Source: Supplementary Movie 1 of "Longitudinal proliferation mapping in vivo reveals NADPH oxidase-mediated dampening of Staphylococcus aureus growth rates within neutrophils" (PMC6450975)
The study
The authors build a fluorescent reporter for the growth of the bacterium Staphylococcus aureus and use it to follow single bacteria during a skin infection in living mice, alongside the host's immune response.

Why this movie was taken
It tests the reporter in living tissue. B6 albino mice were infected in the ear skin with S. aureus carrying the pKikume plasmid, which constantly makes the protein mKikumeGR. This protein is green when made and is turned red by violet light. At 3 h after infection the ear was lit with 405 nm light, then imaged at once by intravital 2-photon microscopy in the anaesthetised mouse. Red: protein converted by the light. Green: unconverted protein, including any made afterwards. Yellow: overlap of both. Host cells are not labelled. The three panels, separated by white lines, are three examples under the same condition; whether they come from different mice is not stated. The printed clock runs from 0 to 61 min, about 1 min per frame. Scale bar 10 µm. The views are probably projections of a z-stack (not stated for this movie).

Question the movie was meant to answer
Do the red and green signals of the bacteria change over the hour after photoconversion in the tissue, and if so, how and where?

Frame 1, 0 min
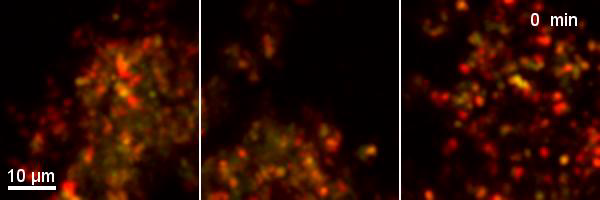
Staphylococcus aureus, a coccus about 1 µm across that divides into clusters, has been living in the mouse ear skin for 3 h. Each bacterium carrying pKikume makes mKikumeGR continuously, and violet light irreversibly cleaves the protein's backbone beside the chromophore, shifting its emission. The converted pool is therefore a fixed stock: division shares it among daughters, while synthesis adds unconverted protein. A growing bacterium should lose converted signal and regain unconverted signal, whereas one that has stopped growing should keep its ratio. Bleaching, protein breakdown or synthesis without division could also shift that ratio. Recruited phagocytes may be present, but they would be invisible here.

At time zero, the bacteria form crowded masses in the first two examples and a looser scatter of spots in the third. Most spots are about 2 µm across, fitting single cocci or small groups blurred by the optics. Converted protein dominates many bacteria, especially the scattered ones and those fringing the first mass, while the dense masses and some individual spots carry both forms. This unconverted protein is the baseline, probably reflecting incomplete conversion, perhaps from uneven light in tissue, or freshly made protein still maturing. It cannot yet be read as growth; only change from this mixed start can.

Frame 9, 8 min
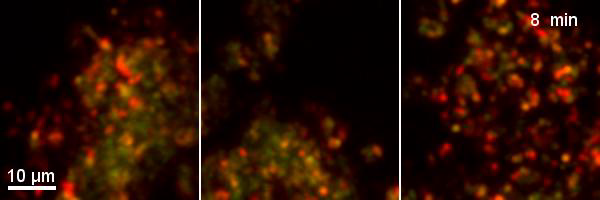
The packed bacteria in the first two examples begin to shift toward unconverted mKikumeGR. In the lower part of the first mass and the core of the second, the unconverted signal rises by roughly 35–45% by 8 min while the converted signal changes by only a few percent, so the shift comes from gain of one form rather than fading of the other. Many individual bacteria, including the brightest converted group in the first mass, keep mostly converted protein. Eight minutes is short for *S. aureus* division, so this early gain is probably protein made before the violet pulse finishing maturation plus new synthesis; growth is not yet shown.

In the third example, bacteria rearrange more than they change ratio. Near the centre, a mixed spot separates from the end of a bright mixed string at about 2 min and lies some 3.5 µm farther away by 6 min, while the pair left behind looks more converted, opposite to growth. *S. aureus* has no flagella, and neighbours do not move with it, so an unlabelled phagocyte may be carrying these bacteria, though shifting overlap or depth could contribute.

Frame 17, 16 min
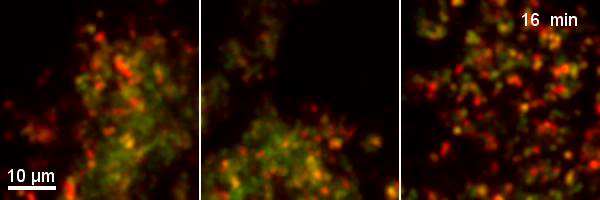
The packed bacteria keep shifting toward unconverted mKikumeGR. In the core of the second mass this signal has about doubled since 0 min while the converted signal is unchanged, so loss of converted protein alone cannot explain the shift; the lower half of the first mass follows closely. The dimmer strand beside the second mass rises too, from a lower start. The scattered bacteria of the third example have also begun, gaining about half again in unconverted signal since 8 min, although converted protein still dominates them. Newly made protein and late maturation of older protein could both contribute. At 16 min, *S. aureus* has had time for less than one division, so growth is becoming plausible but is not shown.

The brightest converted group in the first mass stays in place and keeps its ratio, which suggests that its bacteria make little new protein or simply started with a larger converted stock.

In the third example, a converted group right of centre travels about 4 µm between 10 and 16 min, toward a mixed spot that stays still. This weakens whole-tissue drift as the cause and fits transport by an unlabelled phagocyte, though host cells pushing past could also do it.

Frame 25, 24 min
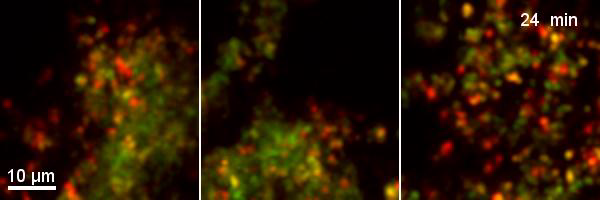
The gain in unconverted mKikumeGR continues in all three settings of *S. aureus*. The centre of the second mass and the lower and right parts of the first keep brightening in this form, and the looser strand beside the second mass, already shifting, gains faster in proportion, by nearly half between 16 and 24 min against about a fifth in the mass. The scattered bacteria of the third example gain by about a third. A gain in separate clusters fits continuing synthesis better than a local rearrangement. The time now allows about one division at best, but late maturation still contributes an unknown share and no division can be resolved, so growth is possible rather than shown.

Bacteria differ even between neighbours: the brightest converted group in the first mass and many at the fringes keep their ratio, probably because they make little new protein.

In the third example, a mixed spot near the centre turns more converted at 20–21 min and is mixed again by 23 min, which is too fast for synthesis and more likely reflects shifting overlap or depth. Below it, a converted cluster draws into a compact spot, fitting handling by unlabelled host cells, though changing depth could do the same.

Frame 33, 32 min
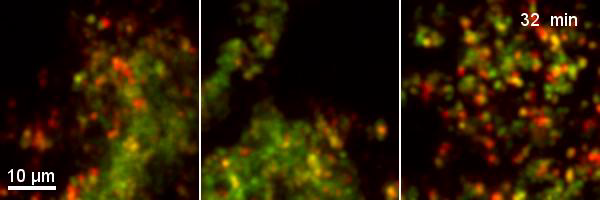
The scattered *S. aureus* of the third example gain unconverted mKikumeGR faster than before, by about two fifths in these 8 min. A patch of mostly unconverted bacteria below the converted band on the right becomes clear at 25–28 min and persists, the band itself turns more mixed, and small unconverted spots stand out near the centre. The patch brightens in both forms, so changing depth helped reveal it, but gains in several groups suggest new synthesis too.

In the second example, the strand and main mass also look more unconverted, as do the lower and right parts of the first mass. A shift still continuing at half an hour fits ongoing synthesis, and probably growth, but does not by itself exclude maturation: related photoconvertible proteins take from about 30 min to more than 11 h to mature (PMC12267110), and the time for mKikumeGR in these bacteria is not known here. Division is still not resolved.

Many fringe bacteria remain mostly converted, while the brightest converted group in the first mass only begins to look fainter and slightly more mixed. In the third example, a mixed central group dims and recovers within minutes, too fast for growth and probably movement in depth, so single spots are weak evidence for it.

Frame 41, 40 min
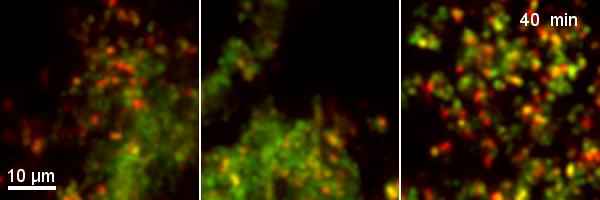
The packed *S. aureus* of the second example keep adding unconverted mKikumeGR, by about a sixth in 8 min in the core of the mass. Its converted signal stays level, so the interior looks unconverted because new signal is added, and dilution itself is not seen; overlap of many bacteria in depth, or spill of unconverted light into the other channel, could hide it. At 40 min there has been time for between one and two divisions at best. A bright mixed group inside this mass fades within about 3 min, too fast for dilution and probably movement in depth.

In the third example, the cluster at the upper left brightens from about 36 min and stays bright, gaining some converted signal as well, so bacteria moving into view probably add to synthesis there. At the lower left, a converted group keeps its ratio while the spot touching it turns brightly mixed by 38–39 min, so neighbours under the same illumination still differ.

The first mass dims in both forms, most at 39 min, then partly recovers, which points to tissue movement or depth rather than protein turnover. Its brightest converted group fades with it but remains mostly converted, so the slight mixing noted at 32 min is weak evidence that it has resumed synthesis.

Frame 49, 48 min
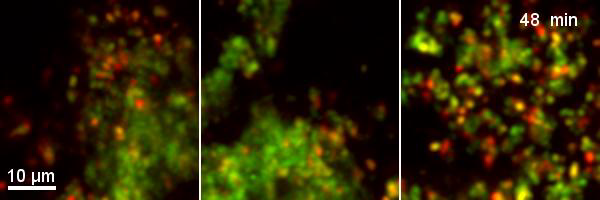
The *S. aureus* keep gaining unconverted mKikumeGR while some groups rearrange. Over these 8 min the unconverted signal rises by about a sixth in the second mass, in the lower first mass and across the third example, and by nearly a third in the strand, with converted signal little changed. The gain has not slowed in the dense masses, which fits continued synthesis. In the third example a small group left of centre brightens by 43 min and persists.

Right of centre in the third example, mostly unconverted bacteria outline a ring about 5 µm across at 40–41 min, which closes into a compact curl by 44 min. Bacteria lining an unlabelled host cell or vacuole that then moved or shrank could explain this, though shifting depth could too. Nearby, one mixed spot gives way to mostly converted signal by 44 min, the reverse of growth and so probably rearrangement.

In the first mass, the brightest converted group breaks into smaller, dimmer spots while a converted spot just below holds its place and ratio. Scattering or depth explains that better than dilution, since little unconverted signal replaces it.

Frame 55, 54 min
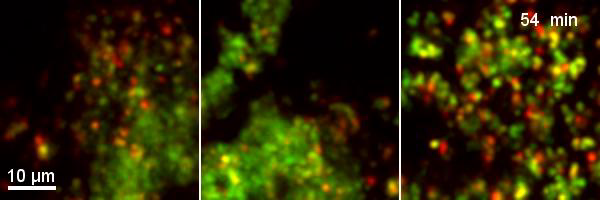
The *S. aureus* of the second and third examples still gain unconverted mKikumeGR, by about a tenth in six minutes in the second mass and in the third example and somewhat more in the strand, while the lower first mass holds nearly level. The continued rise fits synthesis and adds modest support for growth. A dark gap a few micrometres wide at the lower edge of the second mass stays open as the bacteria around it brighten, perhaps space held by unlabelled tissue or a host cell. On the right of this mass, mixed and converted bacteria loosen, and by 54 min some form a crescent about 5 µm long. Host cells pushing in or carrying bacteria could explain this, as could changing depth.

In the third example, a mixed spot beside the cluster above the centre appears at 49 min, fades at 52 min and returns at 53 min, with both forms changing together. Such a reversal must be movement, probably in depth, not synthesis.

Bacteria still differ at close range: at the lower left there, a mixed spot and its converted neighbour keep their separate ratios, as expected if they make protein at different rates.

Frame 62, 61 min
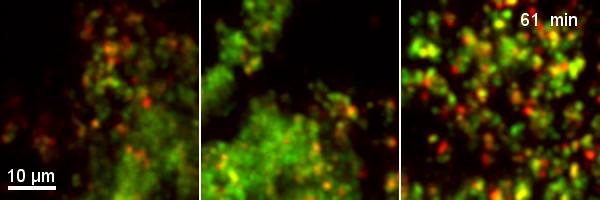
The *S. aureus* end the hour with unequal shares of old and new mKikumeGR, and these last minutes change their arrangement more than their ratio: the second mass levels off in unconverted signal and the third example gains only slightly, while the strand still brightens. In the first mass, the converted spot beside the unconverted interior keeps its place and ratio. Over the hour, the unconverted signal in the core of the second mass has risen about fourfold with almost no change in the converted signal. Most bacteria in the dense masses therefore probably kept synthesizing protein, as growing cells would, while some, especially at the fringes, made little. Late maturation remains a possible contributor, dilution of the old protein was not seen directly, and division was never resolved.

In the second example, the crescent persists, then becomes a more compact, mixed cluster by 61 min, while the gap at the lower edge of the mass remains. In the first example, the outlying mixed group fades in both forms between 54 and 61 min, and bacteria higher up draw into a curved chain by 61 min; both are too quick for growth and probably reflect movement.

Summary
*Staphylococcus aureus* in mouse ear skin makes mKikumeGR continuously. The violet pulse marks existing protein, leaving a fixed converted stock that growth should dilute as unconverted protein is added. At 0 min converted protein dominates many bacteria, but the dense masses already hold a mixture. The packed interiors of the first two examples gain unconverted protein from the first minutes, partly perhaps through late maturation of protein made before the pulse. The strand beside the second mass and the scattered bacteria of the third example are gaining by 8–16 min, the latter fastest at 24–32 min. The rise is steady in the second mass to about 54 min and then levels off, while the strand still brightens. The lasting gain in separate clusters suggests that many bacteria kept synthesizing protein and probably grew. A minority, mainly fringe bacteria and single spots, stay mostly converted to 61 min. Bacteria also shift position throughout, perhaps moved by unlabelled host cells, although changing depth contributes.

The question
Unconverted protein clearly rises; converted protein becomes less prominent mainly by comparison. In the core of the second mass the unconverted signal grows about fourfold while the converted signal stays within a few percent, and across the third example the ratio of unconverted to converted rises about fivefold (compare 0, 32 and 61 min). The first mass gains in its lower part, whereas its upper part loses converted signal as groups scatter or leave focus. The movie answers the question clearly for populations but only partly for individuals, because spots move in and out of depth. It supports growth without proving it: division is unresolved, dilution is not seen directly, and maturation is not separated from synthesis. It has no non-growing control, but in a companion movie bacteria converted at 16 h barely change ratio over an hour while those converted at 3 h about double theirs, so imaging alone does not create the shift.

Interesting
First, packed interiors end with a higher unconverted share than fringes, although crowding might be expected to limit nutrients or oxygen. They also started higher, and in the first mass the proportional gain is similar, so the contrast may partly come from uneven conversion; confidence is moderate. Fringe bacteria may be held or stressed by host cells. Labelling neutrophils and macrophages, then comparing ratios inside and outside them, would test it, as would depleting neutrophils.

Second, the strand in the second example goes from sparse spots at 0 min to a thicker, continuous band by 61 min. Local expansion by division is possible, but its converted signal rises by about half too, which growth cannot do, so movement into view or spill between channels must contribute; confidence in expansion is low. Volume measurements from full z-stacks, with a bacteriostatic control, would test it.

Third, bacteria rearrange within minutes: one group travels about 4 µm toward a stationary spot between 10 and 16 min, and a ring closes between 41 and 44 min. Phagocyte transport or a shrinking vacuole is possible, with low confidence, although a companion movie does show labelled neutrophils moving among such masses and overlapping bacteria from 4 h after infection. Host-membrane labelling and faster volumetric imaging would distinguish these from depth changes.

